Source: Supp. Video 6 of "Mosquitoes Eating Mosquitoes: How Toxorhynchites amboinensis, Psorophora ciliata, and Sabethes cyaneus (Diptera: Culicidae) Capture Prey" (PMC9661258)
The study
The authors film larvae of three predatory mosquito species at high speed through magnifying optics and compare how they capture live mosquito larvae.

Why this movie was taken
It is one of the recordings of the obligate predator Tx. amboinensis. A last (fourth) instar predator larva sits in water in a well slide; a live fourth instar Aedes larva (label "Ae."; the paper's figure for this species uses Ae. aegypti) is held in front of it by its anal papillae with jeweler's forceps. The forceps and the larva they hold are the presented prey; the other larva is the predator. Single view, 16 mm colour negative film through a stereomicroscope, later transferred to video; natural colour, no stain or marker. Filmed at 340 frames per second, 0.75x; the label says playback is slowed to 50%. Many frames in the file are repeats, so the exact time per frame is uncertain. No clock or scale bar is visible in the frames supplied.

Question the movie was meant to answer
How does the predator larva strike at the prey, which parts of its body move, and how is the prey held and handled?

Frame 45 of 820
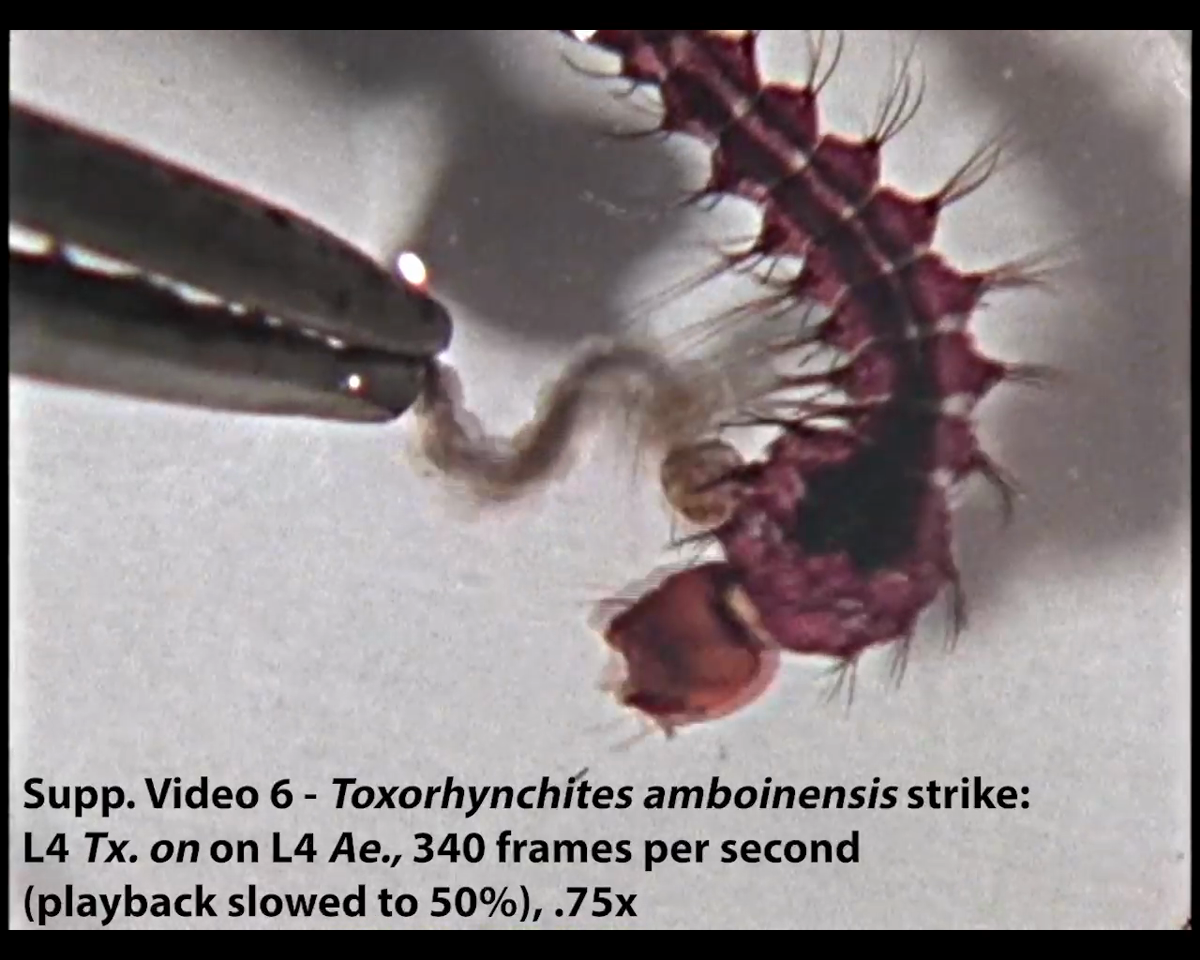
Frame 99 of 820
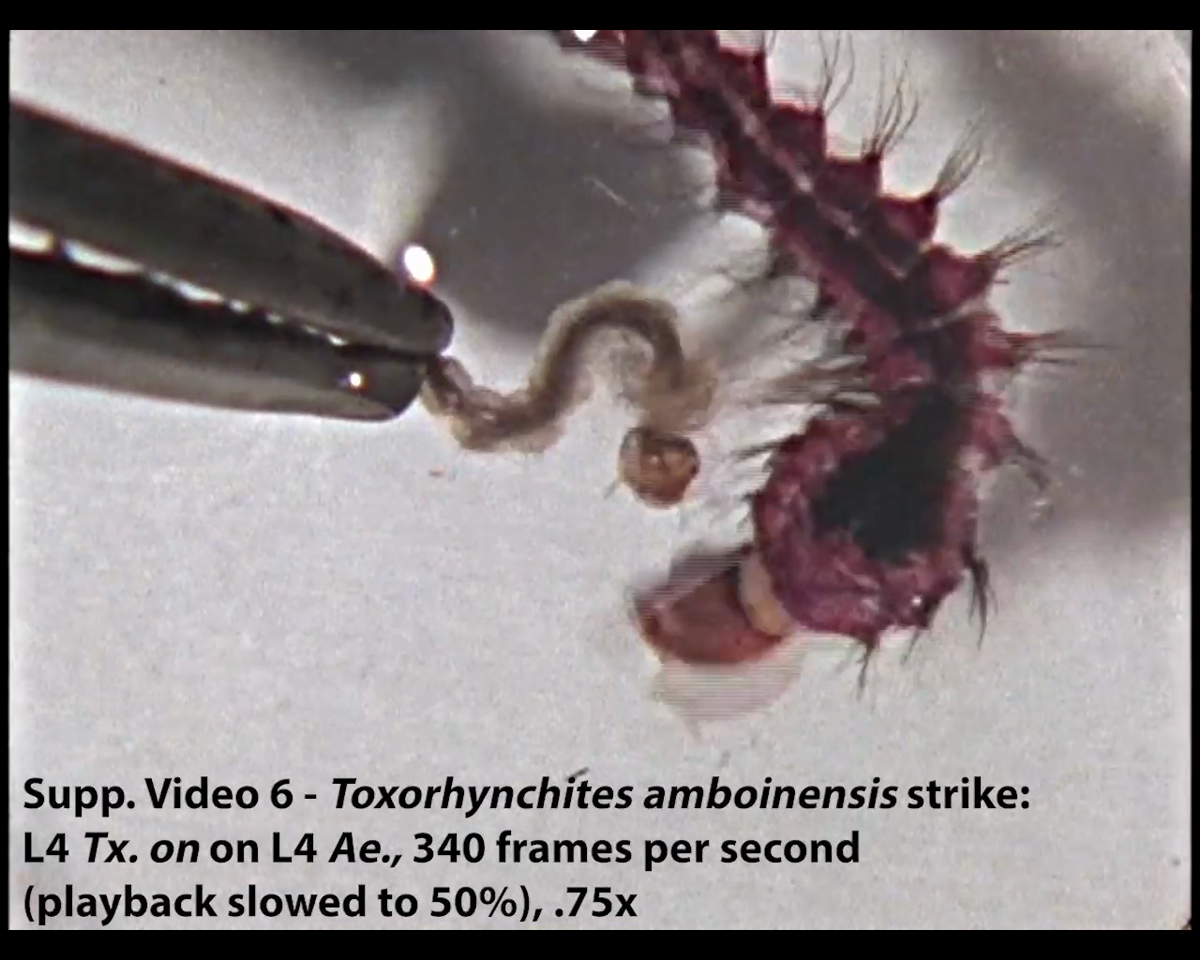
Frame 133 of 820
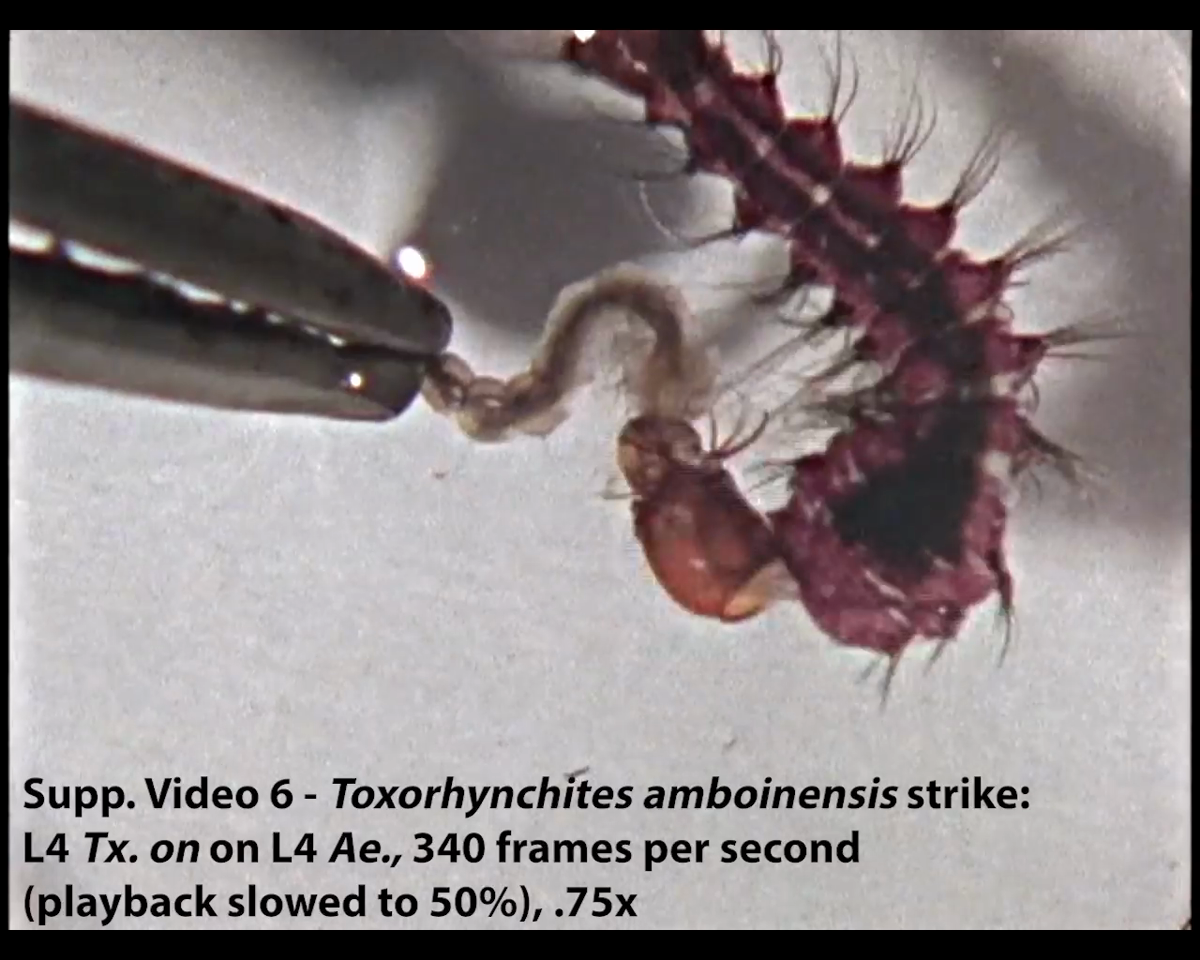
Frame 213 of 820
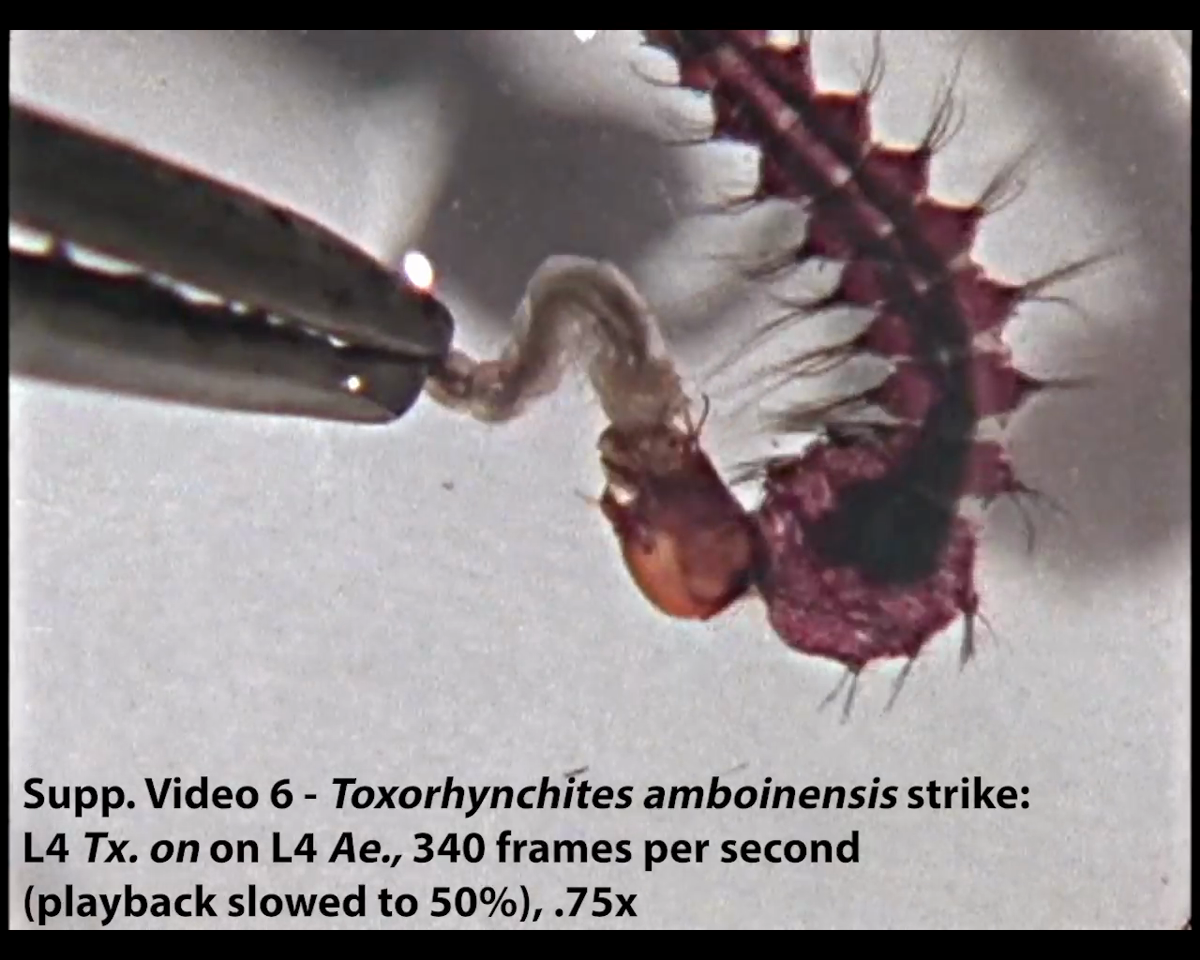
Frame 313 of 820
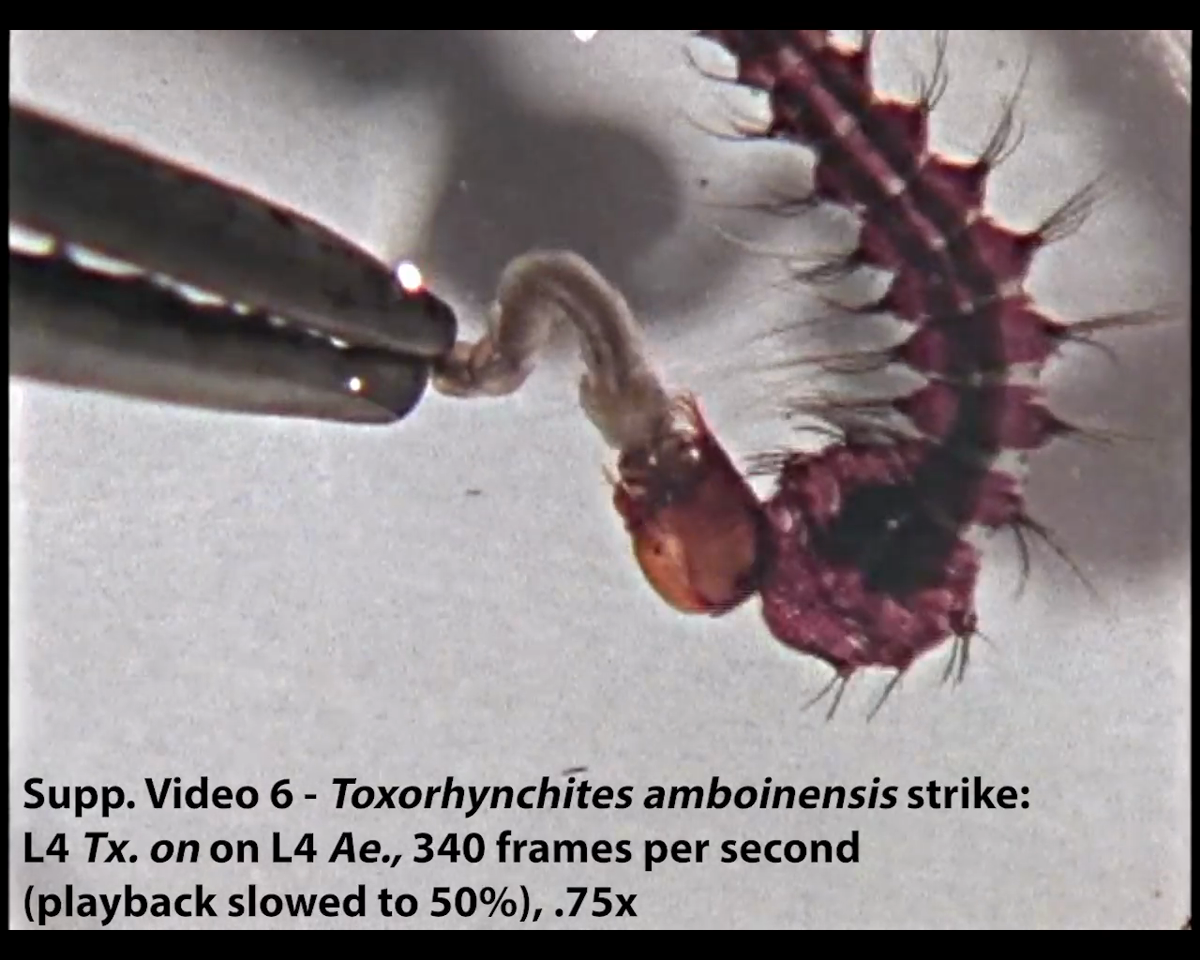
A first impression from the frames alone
The front abdomen crowds together as the neck collar widens, and spreads again as the collar disappears. The collar is narrow at frame 94, broad at frames 99-117, and nearly hidden by frame 213. The front abdominal segments are crowded during the strike (earlier notes measured roughly a tenth shorter) and more widely spaced afterwards. The paired, reversible change fits the abdominal hemolymph squeeze proposed for predatory mosquito larvae, and the quick extension with slower retraction fits fast pressurisation followed by relaxation. Bending or tilt of the abdomen out of the image plane could also shorten it, and pressure is not visible.

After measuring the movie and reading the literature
Predator's front abdomen shortens as its neck shoots out
In the two Toxorhynchites strikes whose abdomen can be seen, the front abdomen looked shorter while the head was thrust out and longer again as it was drawn back, a pairing the source paper already reports; whether this is true contraction or body tilt, and whether pressure drives it, was not tested.

A Toxorhynchites larva catches prey by throwing its head forward on an extensible neck. The first reader noted that the front abdomen crowds together as the pale neck collar widens and spreads again as it disappears. The films cannot decide the cause: one view cannot separate contraction from pitching out of the image plane, and no film records pressure. The visible change is there, and the source paper already reports it.

The film shows a new picture about every 17 file frames. On settled images I followed pale midline spots at the segment joints. At rest, spacing varied by about 0.3 px over five images. In this single strike segment III (by my count) fell from 69.0 to 57.3 px, IV from 68.3 to 59.1, V by 3%. The collar is a sliver at frames 71-89, broad at 105, widest at 121, then a shrinking outer wedge, partly because the turned head covers it. Segment III is back to resting length by frame 189, IV by about 239.

Some measurements disagree. The outer edge of segment I does not shorten. The chord over segments I and II shortens 6-9% in the strike, but falls 8% again during later handling with no strike, so it is not a specific sign. Segments III and IV do not dip then, across 29 images. At frame 89 III and IV are slightly short before the collar opens, but V is long; order is unresolved. A thoracic glint at 105-137 shows that tilt changed, and about 34 degrees of pitch would mimic the largest dip. Width readings did not settle this.

Elsewhere, neck extension occurs in 4 of 4 movies opened. Abdominal shortening appears in 2 of 3 that could be tested: S7, where a three-segment chord fell 6% and recovered, with strong bending and one pre-strike image; and S9 by eye. S10 shows no clear drop by eye; S8 excludes the abdomen.

I favour real contraction at about 65%, with tilt as the main rival. The paper states that all its Tx. amboinensis strikes began with constriction of anterior abdominal segments, that head extension co-occurred with axial contraction of at least one of segments 1-3, and that the mechanism appeared to involve hemostatic pressure (Figs 5 and 7). It credits Linley 1990 with the pressure idea. What remains is a time course from one strike, with a hint that segment IV takes part.

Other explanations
1. Out-of-plane pitch of the front abdomen: about 30% as main cause, and may contribute anyway. For: glint at 105-137; trunk lunges. Against: needs about 34 degrees at III but about 14 at V, so the body would have to curve. Joint widths cannot decide, since pure pitch leaves width unchanged. Untested without a second view.

2. In-plane bending: about 10% for III and IV, since midline spots of single segments were used and later re-bending gives no dip; but it may explain much of the I+II chord (which falls 8% without a strike) and of S7 (strong bending).

3. Roll: midline spot drifts to one edge, slowly and without reversing; unlikely.

4. Blended or repeated frames, or focus: under 3%; settled images only, resting scatter about 0.3 px.

5. Collar loss partly from the turned head covering it: about 50% as a contributor. From 137 on, only an outer wedge remains.

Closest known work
PMC9661258 (opened): nearest. Same species, this movie among those cited, same coupling, same pressure explanation. Left as new: only a per-segment time course in one strike.

PMC2944847 (opened in part): ventral abdominal contractions raise hemolymph flow in adult Anopheles. Same principle that abdominal contraction moves hemolymph; differs in stage, direction (retrograde) and function (circulation).

Linley 1990 (not available; known only through the source): attributed head extension to 'internal' or 'hydrostatic pressure'.

PMC5916278 (not opened): ballistic prey capture in dragonfly larvae; different animal and question.

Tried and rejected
Body width by colour mask: corrupted by bristles and thorax at M3 and unstable at M4; no test of widening, radial compression or tilt. Automatic collar area: misses shaded parts, picks up the head rim after frame 155. I+II chord as a strike marker: rejected, as it also falls without a strike. Trunk leading the neck: rejected as unresolved. Tubercle spacing in S9 and S10: by eye only, front segments near the frame edge, and the two disagree. Searches found no other paper on Toxorhynchites strike mechanics.

